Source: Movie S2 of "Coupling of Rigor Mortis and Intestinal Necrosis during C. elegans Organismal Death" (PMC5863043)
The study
The authors film C. elegans as they die, either young adults killed with a lethal chemical (tert-butylhydroperoxide) or heat, or old worms dying naturally, and follow what happens to the body, muscles and intestine during death.

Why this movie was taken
It is the natural-death case, to compare with young adults killed by stress. It shows a wild-type (N2) hermaphrodite dying of old age, with no lethal treatment. For such recordings, barely mobile worms at an advanced stage of senescence were picked and imaged every 15 min for 4-20 h as they expired; this movie covers 15 h of real time. There is one greyscale panel, apparently transmitted light, and no fluorescent marker is described for this movie. No clock, scale bar or head/tail label is visible in the two frames checked, so which end is the head is not given. The first frame is darker than the last; whether this is a video fade or an illumination change is unsure. The exact time per video frame is also unsure.

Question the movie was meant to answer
Does the size or shape of the body change while a worm dies of old age, and if so how, when and where along the body?

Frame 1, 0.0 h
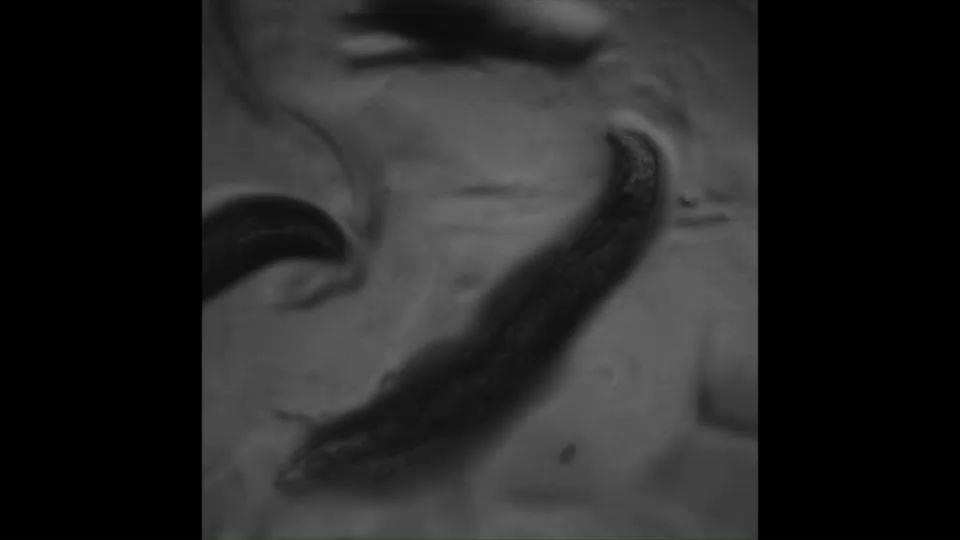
An aged hermaphrodite lies on the plate, its body a pressurised tube: a flexible collagen cuticle and hypodermis enclose fluid, intestine and gonad, and four longitudinal strips of body-wall muscle pull against that internal pressure. Worms have no circular body-wall muscle, so pressure and cuticle elasticity restore length after each contraction. Body length and width therefore report the balance between muscle tension, turgor and cuticle stiffness. Relaxing one muscle row while contracting the opposite one bends the worm; contracting all of them together would shorten it. Dying muscle could lose tension, or could lock in contraction if ATP runs out and calcium stays high, so the recording tests whether old-age death shifts that balance, and where first.

At the start the animal is extended, with one end hooked and the other tapering, and its outline is uneven along one flank, perhaps reflecting senescent tissue or the vulval region. The trunk is much more opaque than the two ends, probably because gut granules, lipid and yolk scatter light there, although the dim frame exaggerates this. A single frame cannot show whether it still moves or pumps its pharynx; the selection of barely mobile worms suggests it is alive but near death. Neither end can yet be identified as the head.

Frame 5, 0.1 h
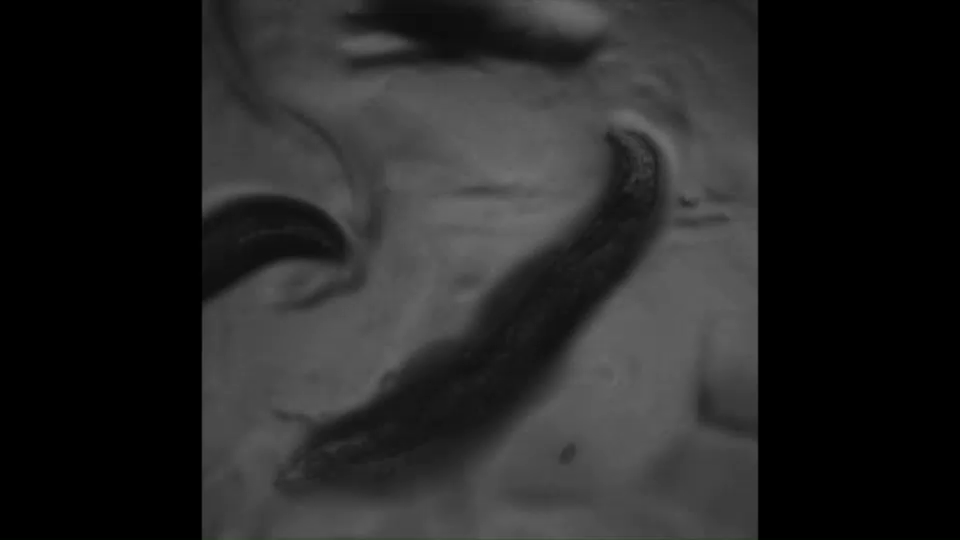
The worm holds its posture: the hooked end keeps the same curvature, the trunk the same width and the uneven flank the same contour, so neither net shortening nor loss of turgor is visible yet. This says little about whether its muscles still work. The interval is shorter than the stated 15 min between images, so these frames may repeat a single exposure, and their stillness cannot be read as paralysis or death.

The unchanged shape serves mainly as the baseline length and width for judging later change. The persistent hook could be held by muscle tone that is stronger on its concave side, or could be a passive bend kept by the cuticle and by surface tension against the agar. Only movement or straightening later could separate these.

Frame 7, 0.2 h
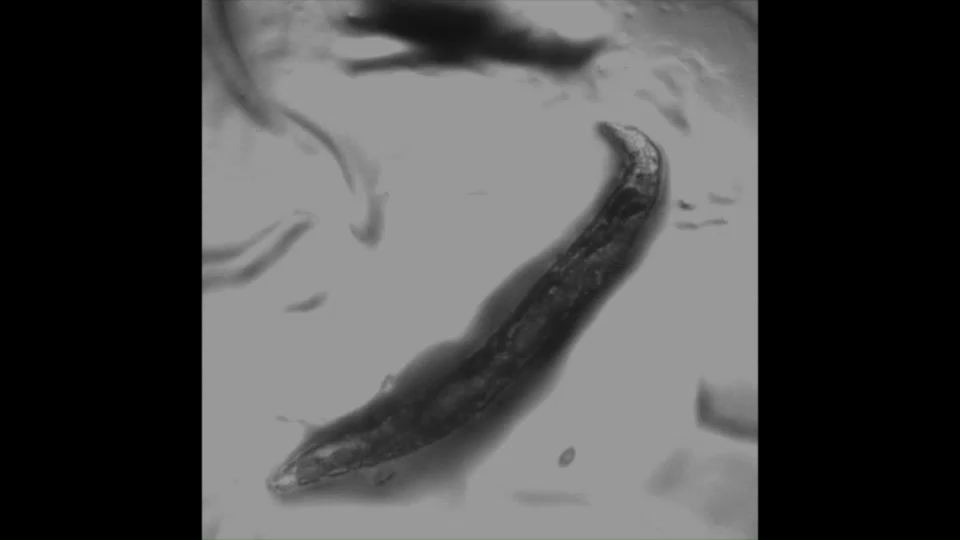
The dying worm stays in place with nearly the same bend, while a neighbouring worm has gone by the next image, leaving outlines on the surface where it lay. Its departure was not filmed, but it probably crawled off on working body-wall muscle, whereas the aged animal makes no net progress. The aged worm's hooked tip reaches slightly further out, but brighter, sharper imaging also reveals the pale ends, so this is not secure evidence of muscle activity or lengthening.

The better contrast suggests which end is which. At the hooked end, dark gut granules stop well short of the tip, leaving a clear region of roughly a sixth of the body length, as expected where the pharynx lies ahead of the intestine. At the opposite end, granular tissue reaches close to the tip, as the intestine does in the tail. The hooked end is therefore probably the head. Between them, the mottled, opaque trunk is probably intestine and gonad remnants packed with light-scattering material.

The bulging flank I attributed to senescent tissue or the vulva now looks mostly like a smooth shadow outside the textured body, perhaps a liquid meniscus. Body width should be judged from the inner outline, and this frame is the better baseline.

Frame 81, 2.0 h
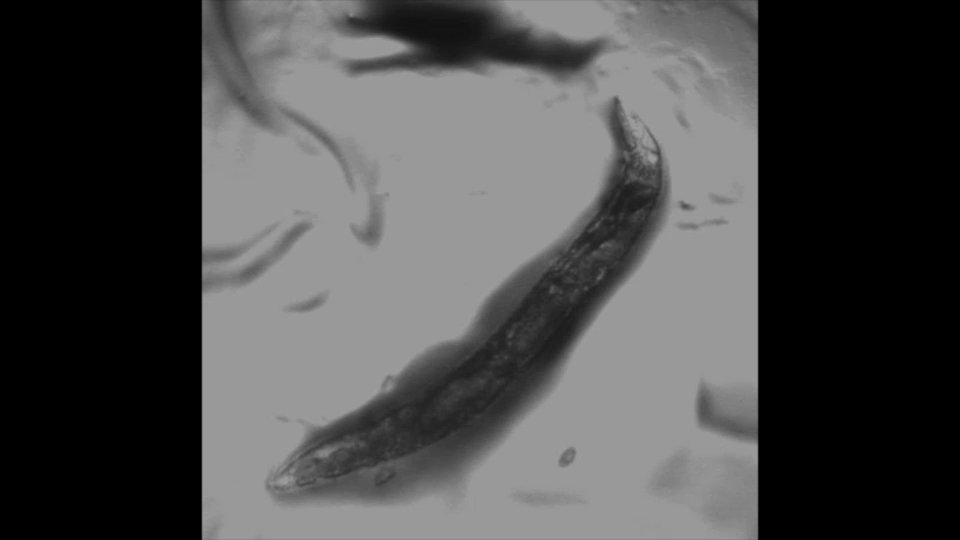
The worm is still making small movements, confined to its probable head. By about 0.8 h the tissue at the base of the clear region and the front of the gut push forward by roughly 2% of body length; they slip back more than half as far by 1.2 h, then shift to and fro in smaller steps. The midbody and probable tail stay almost still throughout. Reversals of this kind fit weak, intermittent contraction of head muscle better than passive creep, so the animal is probably still alive, although drying or shifting of the surface film could also nudge the head.

Alongside these movements the head slowly unbends. Its tip first reaches forward, then swings outward, turning the hook into a shallow bend by 2 h, so the bend was not rigidly set by the cuticle or held fast by the agar. Tone in the muscle on its concave side may be fading, letting cuticle elasticity and internal pressure straighten the head; contraction on the opposite side would look the same.

The inner outline of the trunk shows no clear shortening or widening. Intestinal and gonadal texture looks crisper behind the midbody, perhaps from a slight body roll or focus change, so it is not evidence of tissue breakdown.

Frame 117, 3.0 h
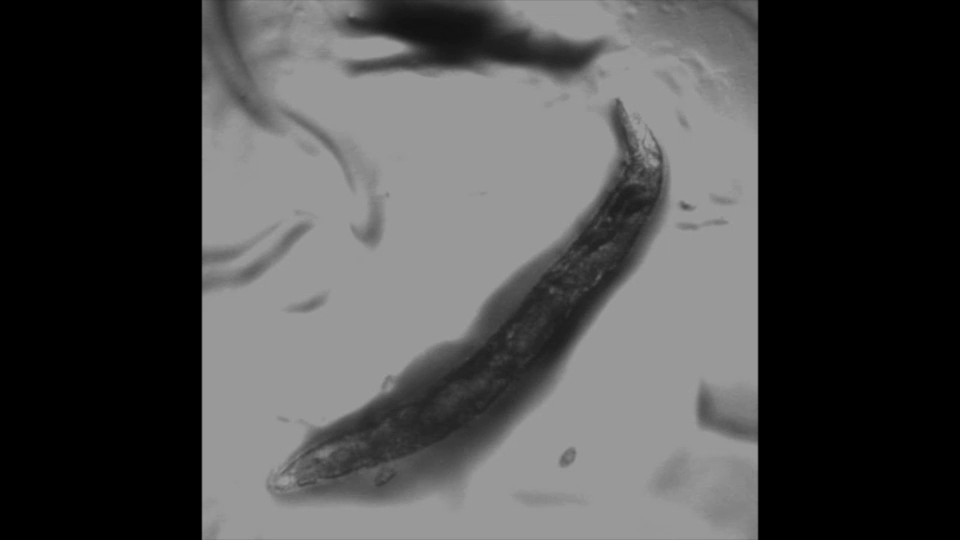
The worm's movements die down over this hour. Just after 2 h the base of the clear region and the front of the gut still shift by up to about 1% of body length between images; later shifts are about 0.3% or less, although they still reverse direction until close to 3 h. Unbending has also largely stopped: the probable head keeps its shallow bend, its tip shifting only slightly, while the trunk and probable tail stay in place. The inner outline shows no clear shortening, narrowing or swelling.

The remaining to-and-fro shifts suggest that head muscle, or its motor input, is failing but not yet silent. The forces that set the head's bend have reached a near balance, perhaps because concave-side muscle tone has fallen until cuticle stiffness and adhesion to the agar can hold what bend remains. That balance does not prove that muscle has died.

Fine lines across the inner side of the head's base look somewhat clearer, perhaps cuticle folds or a small change in focus. Gut and gonad texture shifts only subtly, without obvious breakdown or loss of contents. So far, fading movement has not been accompanied by whole-body contraction or collapse of turgor.

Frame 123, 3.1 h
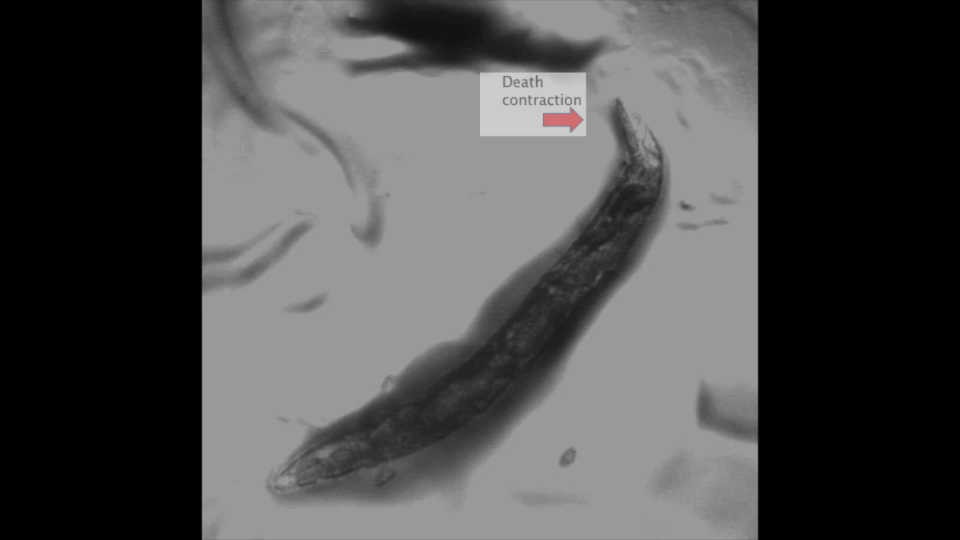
The worm has not visibly changed shape: the bend, tip position and inner width of the probable head all match the previous frame. A new image does fall within this interval, and the tissue at the base of the clear region, which had been shifting to and fro, does not move in it. One still step is too little to show that its muscles have fallen silent.

The authors now mark this end "Death contraction", apparently flagging where body-wall muscle shortening begins. No shortening is visible yet, so the label sets an expectation and is not itself evidence. In dying muscle, a rise in cytosolic calcium would drive myosin onto actin, and loss of ATP would keep the crossbridges locked. If all the muscle rows shortened together, this end should draw back toward the trunk and perhaps thicken or wrinkle; one-sided contraction would bend it instead.

This makes the stalled unbending less convincing as a sign that the muscle has simply gone slack. The label does not say whether this end is head or tail, but its clear region ahead of the gut still favours the head.

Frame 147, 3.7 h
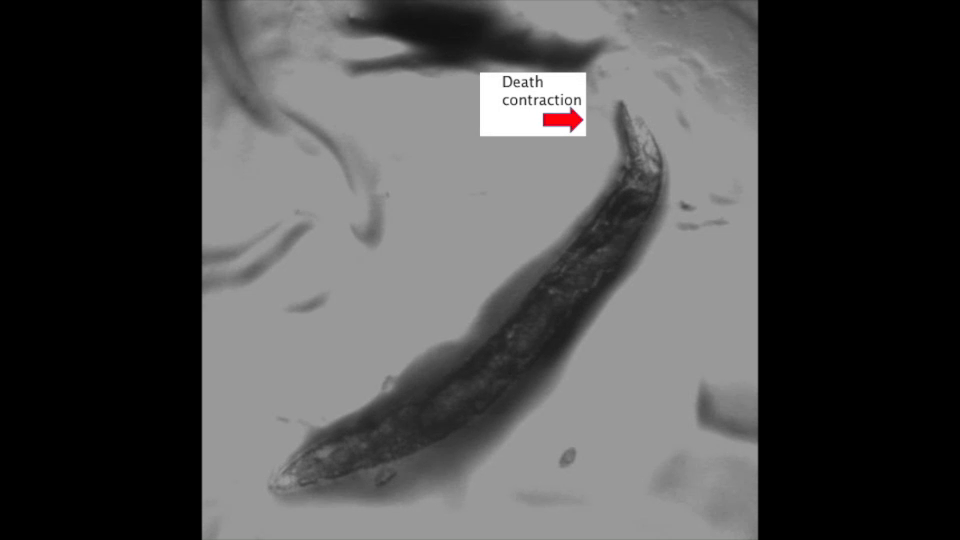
The worm's head has begun to draw back toward the trunk. From about 3.3 h the base of the clear region and the front of the gut move trunkward step after step, by almost 1% of body length, with no more of the to-and-fro seen before 3 h. Tissue further back shifts less and the midbody not at all, so the shortening lies behind the clear region, over the front of the intestine, and the presumed pharynx is being pulled back almost whole. The tip lags slightly, drifting outward before it retreats.

Body-wall muscle here is probably gaining tension on several sides, because the head retracts without hooking again. Calcium-driven contraction or ATP-depleted crossbridges could both do this; the movie cannot separate them. The switch from reversing shifts to a one-way pull suggests that living movement gave way to the death contraction within a few images, though movements between images would be missed.

The trunk keeps its inner width and the far end barely moves, so any shortening is still local. The balance I inferred at 3.0 h was a pause, not a final resting state.

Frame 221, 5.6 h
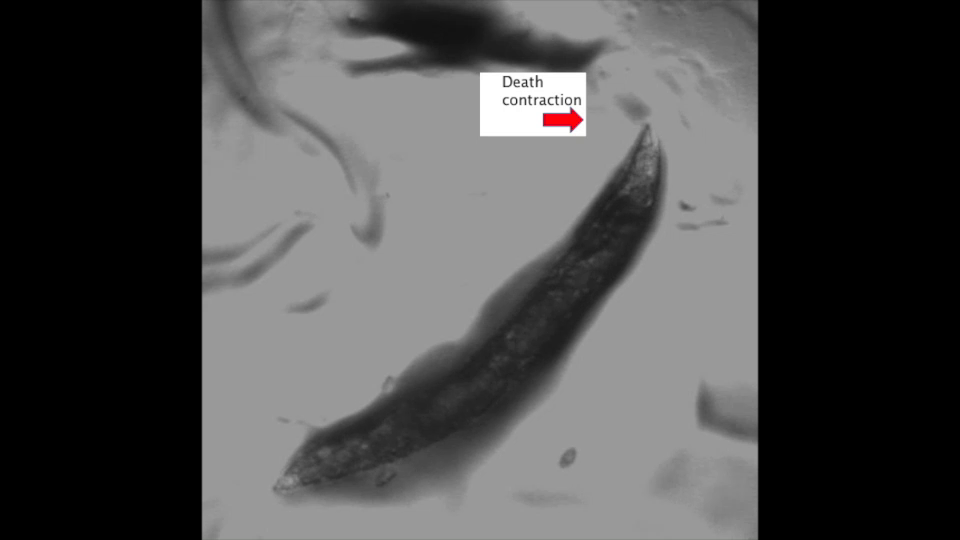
The worm's head is now clearly contracting, so the slight pull I saw by 3.7 h was real. The base of the clear region keeps retreating throughout, while the tip barely moves until about 4.0 h, then draws back, fastest from about 4.7 h, swinging further outward and leaving a mark on the surface where it had rested. The body has lost roughly 4-5% of its length since 3.7 h. Unbending alone would not pull the tip in, so body-wall muscle is probably shortening on several sides, first over the front of the gut and then along the clear region too. The clear region becomes shorter and the kink at its base fills out, as expected if a fluid-filled body keeps its volume while losing length.

The pull over hours fits muscle drifting into calcium-driven or ATP-depleted crossbridge locking better than a neural twitch. Shortening remains mostly local: midbody width changes little, and the far tip draws in by only about 0.4% of body length.

A rounded structure now stands out at the base of the clear region, directly ahead of the dark gut. It resembles the pharynx's terminal bulb, which strengthens the case that this end is the head.

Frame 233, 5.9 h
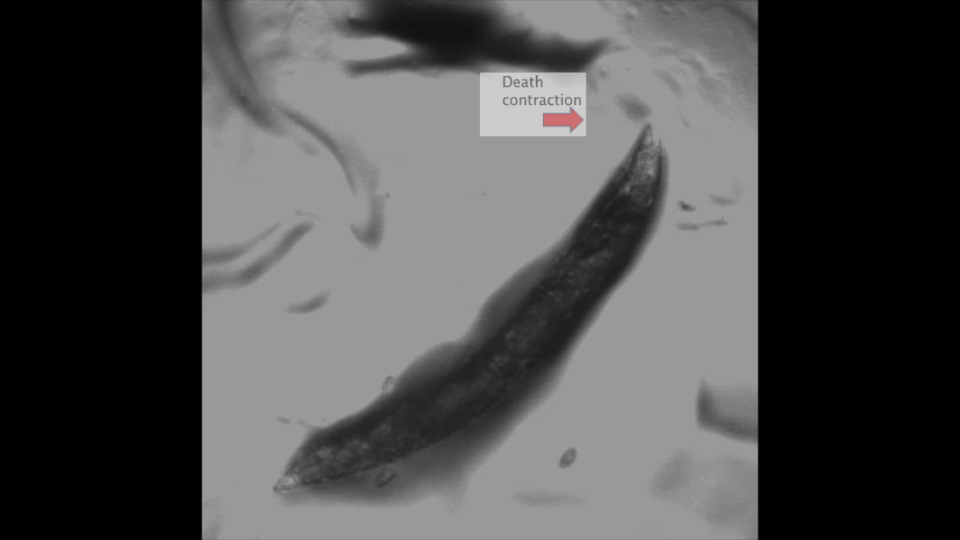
The worm holds the contraction it has built up. The marked end stays drawn in and does not spring back, but it does not clearly retract further either: its tip and flank shift only very slightly outward, and the inner width of the trunk and the far tip look unchanged. Muscle tension here is probably now nearly balanced by compressed cuticle and internal pressure. A contraction held without release fits persistently attached crossbridges, from high calcium or lost ATP, although the interval spans only about one or two imaging steps, so a brief pause is equally possible. The authors' label fades out, which may mean that they consider the main contraction over, but that is not evidence that muscle activity has ended.

The rounded structure at the base of the clear region keeps its place and outline. That modestly supports a solid organ such as the pharyngeal terminal bulb, and so the head, but shows nothing about pumping.

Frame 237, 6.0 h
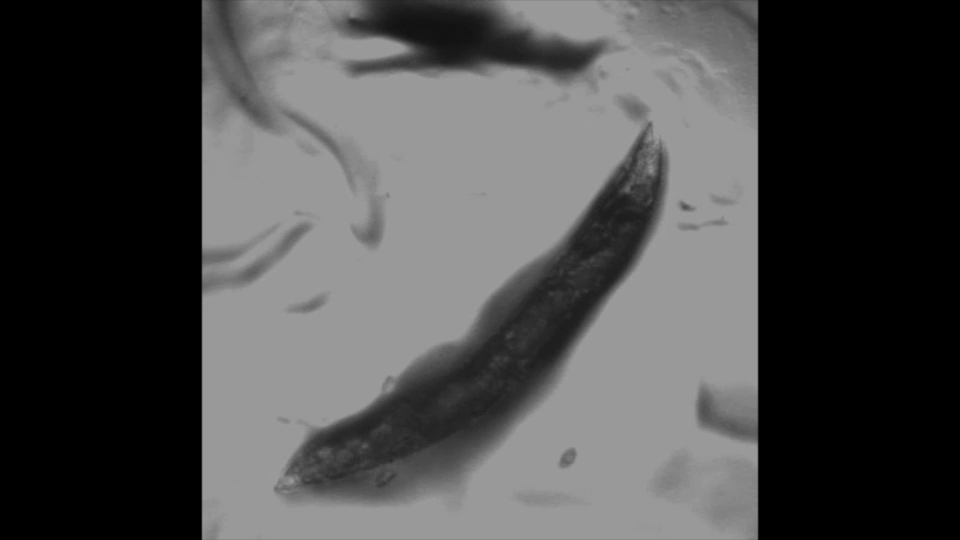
The worm is no longer pulling itself shorter: its marked end stays drawn in, and if anything the tip gives back a sliver of length. In a single small step the tip moves outward and slightly away from the trunk, by roughly half a percent of body length, while the far tip and the inner width of the trunk stay put. This could be a slight loss of muscle tension, letting compressed cuticle and internal pressure push the tip out, or continued unbending of that end. A small roll or tilt would look similar, so it is not firm evidence of relaxation.

With most of the shortening retained, the near balance of forces I proposed at 5.9 h still holds, though it may not be a completely rigid lock. The rounded structure at the base of the clear region is better outlined but hardly moves, consistent with a pharyngeal bulb seen at a slightly different focus or angle.

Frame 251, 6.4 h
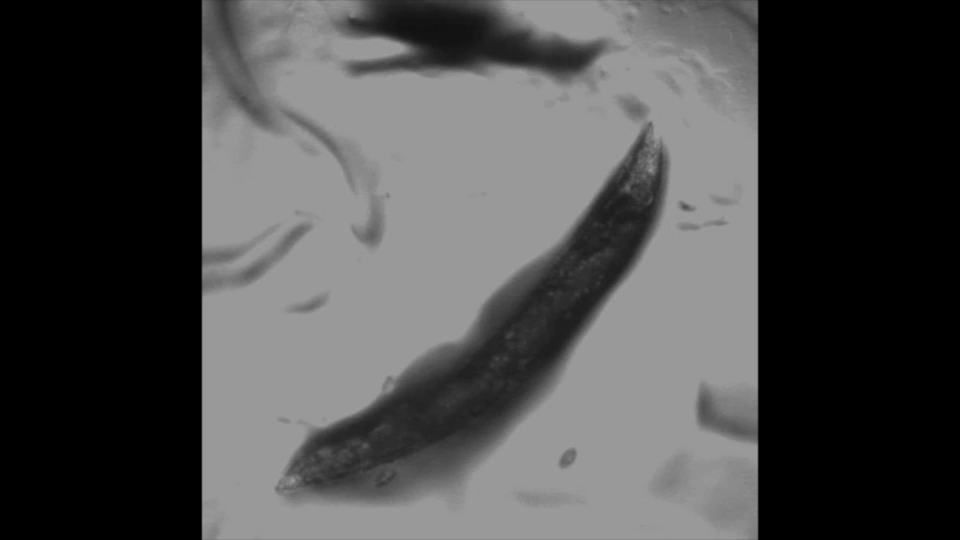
The worm's head holds the contraction it has built up, with no clear further shortening or recoil. Its tip, the presumed pharyngeal bulb and the inner width of the trunk stay where they were at 6.0 h. The tiny outward step noted then has not continued, so it was probably a small readjustment or tilt rather than the start of relaxation. This longer plateau strengthens the case for a near balance between persistently attached crossbridges and the compressed cuticle and internal pressure. Passive tissue stiffness could also be helping to hold the shortened form.

The opposite end, probably the tail, is still drawing in by small steps, about 0.2% of body length here and 0.5% since 5.6 h. Its muscle may therefore be contracting later than the head's, although a shift this small needs confirming.

Inside the trunk, small granules behind the head look more discrete, while the rounded bodies near the far end and the outline of the presumed bulb fade slightly. Gut or gonad contents may be settling, but a slight roll or focus change explains opposite changes at the two ends equally well, so this is not evidence of tissue breakdown.

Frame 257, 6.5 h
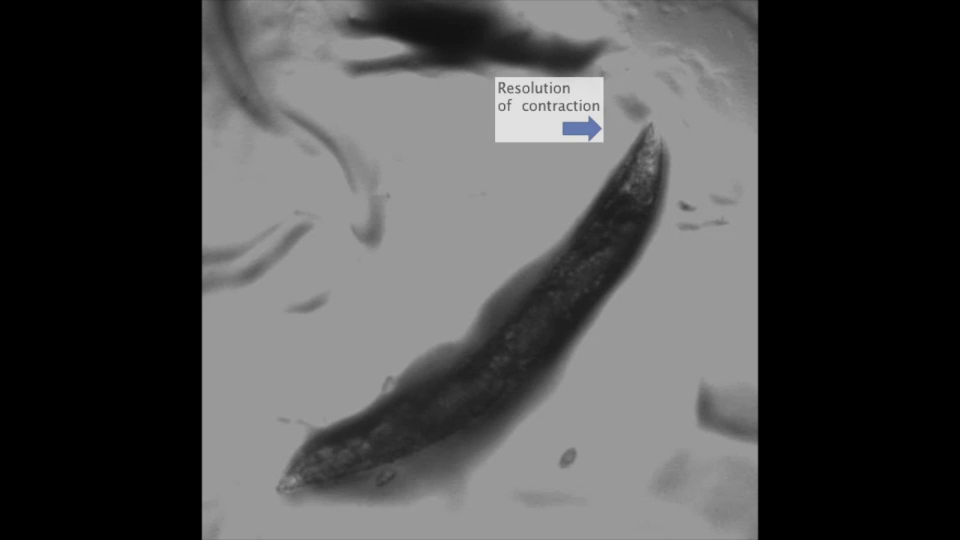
The worm's head has not visibly begun to release its contraction: its tip, the presumed pharyngeal bulb and the inner width of the trunk all match 6.4 h. Only about one new image falls within this interval, so this stillness barely tests how stable the plateau is.

The authors now label this end "Resolution of contraction", which suggests that they see relaxation starting about here. If muscle tension fell, the compressed cuticle and any remaining internal pressure should push the tip back out and make this end longer and slimmer. In vertebrate muscle, rigor resolves as proteases weaken the sarcomere rather than by ATP returning to detach the crossbridges; something similar may happen here, but transmitted light cannot show it.

The label makes the small outward step at 6.0 h a more plausible first sign of release, though tilt remains possible, and the balance I called stable may be only temporary.

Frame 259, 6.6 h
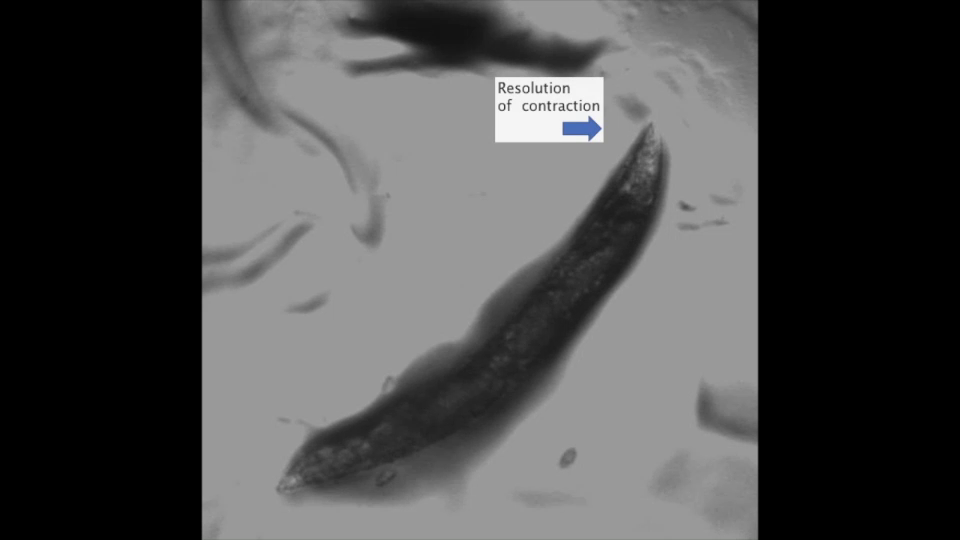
[6.6 h] The worm still holds its contraction: the tip of the marked end, the presumed pharyngeal bulb at the base of the clear region, the granules behind it and the inner width of the trunk all match 6.5 h. Only the authors' label has strengthened. The interval is probably shorter than one imaging step, so this stillness neither supports nor contradicts the start of relaxation.

If the authors are right, muscle tension must soon fall below the force stored in the compressed cuticle and body fluid. How much length then returns would be informative: near-full recovery would imply that the cuticle is still elastic and the body still holds its fluid, whereas a slack muscle in a leaky or stiffened body could stay short.

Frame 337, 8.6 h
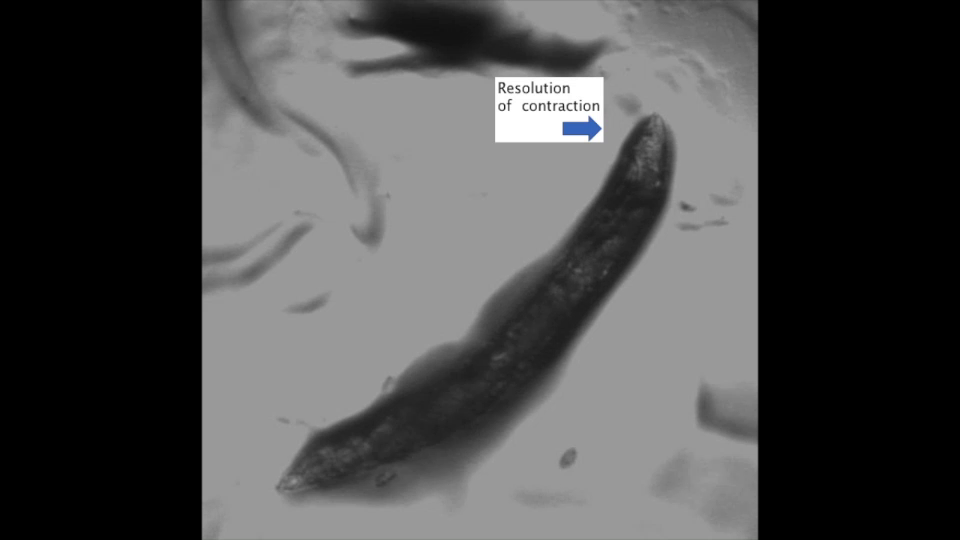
The worm is now releasing its contraction, and the release starts behind the tip. From about 6.7 h the presumed pharyngeal bulb and the front of the gut slide forward, while the tip stays put until about 7.2 h and then follows. By 8.6 h the bulb has advanced by more than 3% of body length but the tip by only about 2%, both slowing after 7.9 h. Tissue further back in the trunk moves much less. The anterior gut region is therefore lengthening while the clear region ahead of the bulb becomes shorter still.

Muscle over the anterior gut has probably weakened first, letting cuticle recoil and internal pressure extend that region, while muscle or stiff tissue nearer the nose still resists. I predicted this end would become slimmer, but it becomes blunter and fuller, as expected if fluid and pharynx are pushed into a tip that has not yet let go; a slight roll could add to the apparent width. Slow failure of crossbridges or sarcomeres, perhaps by proteolysis, could explain the gradual release, but remains a guess.

The opposite end stops drawing in at about 7 h and then roughly holds its place, so the first clear release is local to the head. The rounded shape further supports this end being the head.

